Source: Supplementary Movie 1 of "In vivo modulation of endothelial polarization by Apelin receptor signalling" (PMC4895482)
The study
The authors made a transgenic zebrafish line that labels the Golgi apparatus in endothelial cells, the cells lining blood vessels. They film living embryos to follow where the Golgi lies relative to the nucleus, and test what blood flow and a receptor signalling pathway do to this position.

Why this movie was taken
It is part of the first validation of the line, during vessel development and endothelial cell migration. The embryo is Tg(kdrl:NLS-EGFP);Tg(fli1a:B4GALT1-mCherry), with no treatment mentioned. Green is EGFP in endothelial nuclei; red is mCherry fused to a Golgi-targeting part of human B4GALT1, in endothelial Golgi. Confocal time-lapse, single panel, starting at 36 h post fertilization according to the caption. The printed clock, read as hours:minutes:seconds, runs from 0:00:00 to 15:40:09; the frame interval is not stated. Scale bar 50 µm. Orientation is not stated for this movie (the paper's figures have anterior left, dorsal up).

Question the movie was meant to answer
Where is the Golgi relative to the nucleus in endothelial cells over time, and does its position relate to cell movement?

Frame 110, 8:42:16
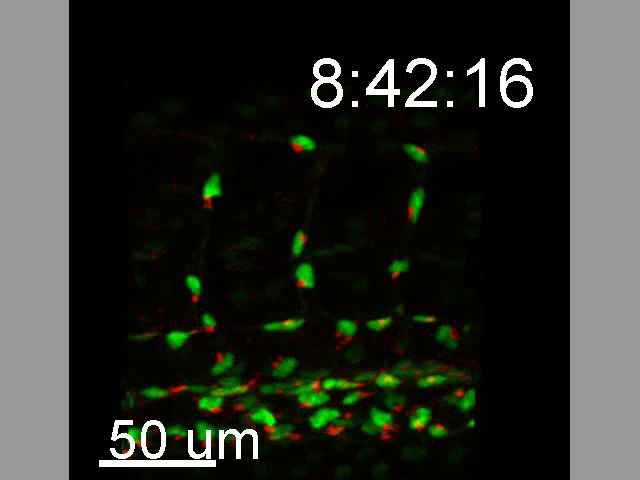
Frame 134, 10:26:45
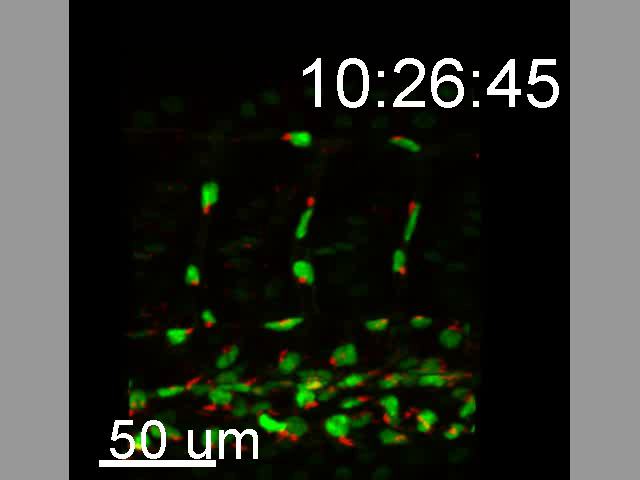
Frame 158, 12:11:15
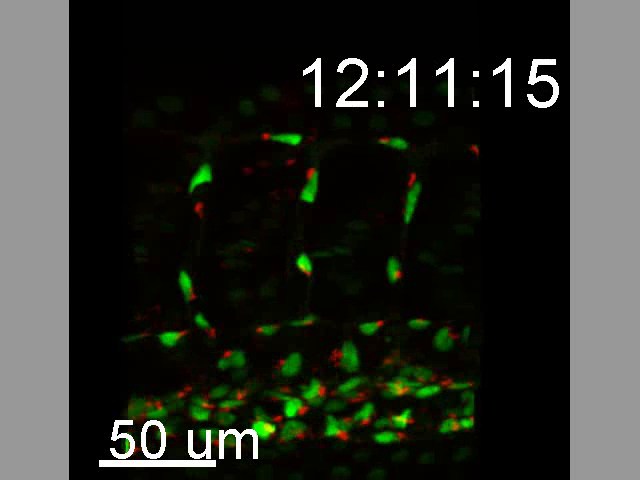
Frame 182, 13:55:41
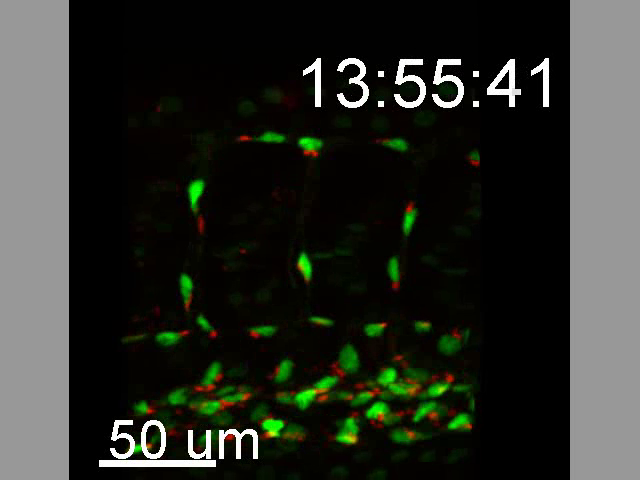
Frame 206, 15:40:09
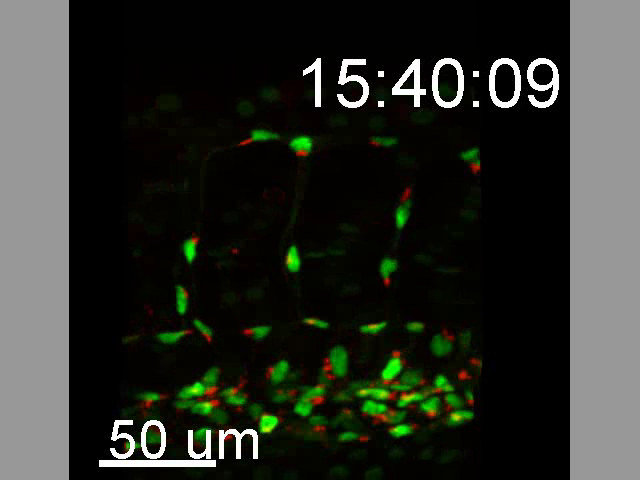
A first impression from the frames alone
A sudden nuclear drop of roughly 20 µm within one sampled interval, while the stalk stays connected dorsally. Seen: between 13:55:41 and 14:47:55 the nucleus falls by about a third of the stalk height, much faster than its earlier descent. It passes its Golgi, which ends at its dorsal tip. A faint outline still runs up to the dorsal vessel. Inference: the nucleus may be sliding inside a cell that remains attached dorsally, like a release of stored tension, so nuclear position would be a poor measure of cell migration. Alternatively, the whole cell may have let go and another cell may cover the upper stalk.

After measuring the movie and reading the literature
Vessel cell nucleus drops past its Golgi
In one growing fish vessel, the Golgi sat below one cell's nucleus for about two and a half hours, then between two recorded time points the nucleus dropped about a quarter of the vessel's height and ended just past a Golgi that had moved far less.

What cannot be tested comes first. Whether the cell stayed attached dorsally, and whether tension drove the drop, needs a membrane, junction or force measurement that this movie lacks. The reader's explanation is therefore undecided.

The drop itself is real, one event in one cell. The movie contains 19 scans 52 minutes apart, padded with repeats. Between two of them the top nucleus of the left sprout moved 51 pixels towards the aorta, about 22 µm by the movie's bar and roughly 27% of the vessel's height. The background shifted by under one pixel vertically, the lower nucleus by 4-5. Counts and brightness give no sign of swap, loss or division.

What the reader left out is the preparation. In the four scans before the drop the Golgi lay 24-34 pixels below this nucleus. During the drop the Golgi moved 14 pixels and the nucleus ended just beyond it. The simplest reading is that a cell already polarised downwards had its nucleus catch up and overshoot.

Five of 84 hand-linked nuclear steps exceeded 25 pixels, in four of seven cells and both directions. In five of five the Golgi was ahead beforehand, moved less, and finished level or behind. Much speaks against making this a rule. Tallied by hand from the same tracks, 24 of 29 steps that began with a Golgi lead of 15 pixels or more gave no jump. Several 15-19 pixel steps had both organelles moving together, and one moved the nucleus away from its Golgi. Picking large nuclear steps also favours overtaking. All this is one embryo; none of the three other movies shows a comparable jump, though they see mainly vessel bases, and in Movie 3 a nucleus descends gradually.

The upper outline is faint and compressed; at the last scan a line runs from a dorsal-vessel cell into this stalk, so another cell may cover it. The lower cell's Golgi also turned dorsally at the end, perhaps a flow change, which would not explain the drop.

The source paper's Supplementary Figure 1 uses this movie but shows the middle and right vessels and stops at 13:03. Its text says the Golgi moves when cells stop; in the one tip cell it marks at 7:50, the nucleus moved 31 pixels and the Golgi 11.

Downward movement of arterial intersegmental cells with ventral Golgi is known. Golgi first, nucleus second is established in neurons. What is left is a small set of endothelial nuclear bursts, worth minute-scale imaging with a mosaic membrane label.

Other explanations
1. Nucleus slides inside a cell still attached dorsally, stored tension released (the reader's): about 15%. For: nucleus moves more than Golgi; an outline persists above. Against: Golgi had already led down for over 2.5 h; the outline cannot be assigned and at 15:40 looks continuous with a DLAV cell; no force or membrane data.
2. The whole cell let go or withdrew dorsally while a DLAV cell's process covers the upper stalk: about 20%; can coexist with the best reading. For: the neighbour's Golgi points to this ISV and a line from it enters the stalk at 15:40. Against: no cell borders; the 14:47 outline is limited by compression.
3. Flow onset, reversal or artery-to-vein change: about 8% for the drop, more for the later Golgi side. For: the lower cell's Golgi also turns, +10 to -7 px, at 15:40, and the paper reports ISV Golgi turning upstream within 30 min of flow onset. Against: does not require a 51 px nuclear move; no flow channel.
4. Swap, drift, focus or splice: under 5%.
5. Mitosis: under 5%; no extra nucleus.

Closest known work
Nearest: PMC6737902 (opened, passages), same Golgi line and vessel. ECs of future arterial ISVs polarise ventrally and stay or move slightly ventrally, so downward movement with ventral Golgi is known. Left as new: only the size of a single nuclear step and the overtaking of the Golgi; they report phase-averaged nuclear speeds.
PMC4401640 (opened, passages): live ISV Golgi ahead of nucleus in migrating cells, occasionally pointing to the aorta. No catch-up found.
PMC6294260 (opened): ISV ECs polarise and migrate against flow; no stepwise nuclear movement in passages read.
PMC8318303 (opened, passages): EC 'nucleus migration' in caudal vein pruning with retraction of extensions; no Golgi, other vessel.
PMC5898915 (opened, passages): Golgi position in sprouting ECs; no nuclear burst in passages read.
PMC4289176 (opened, passages): neurons, Golgi enters leading process, then nucleus follows, myosin II dependent. Same sequence; other cell type, mechanism tested.
PMC10059686: abstract only.

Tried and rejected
Drift and splice: sub-pixel vertical background shift. Identity swap and division: counts and brightness do not support them. A first enlarged crop missed the stalk because the embryo drifts right early. Upper-stalk profile could not separate attachment from withdrawal: at most 8-16 grey levels before and 10 after, with block artefacts. General two-stroke rule: not supported as a rule, 24 of 29 Golgi-lead steps gave no jump (hand tally from a check tracks). Repeat in Movies 2-4: none seen, weak test. Literature: seven searches found no endothelial description of nuclear overtaking; title and abstract search only, so absence is weak.

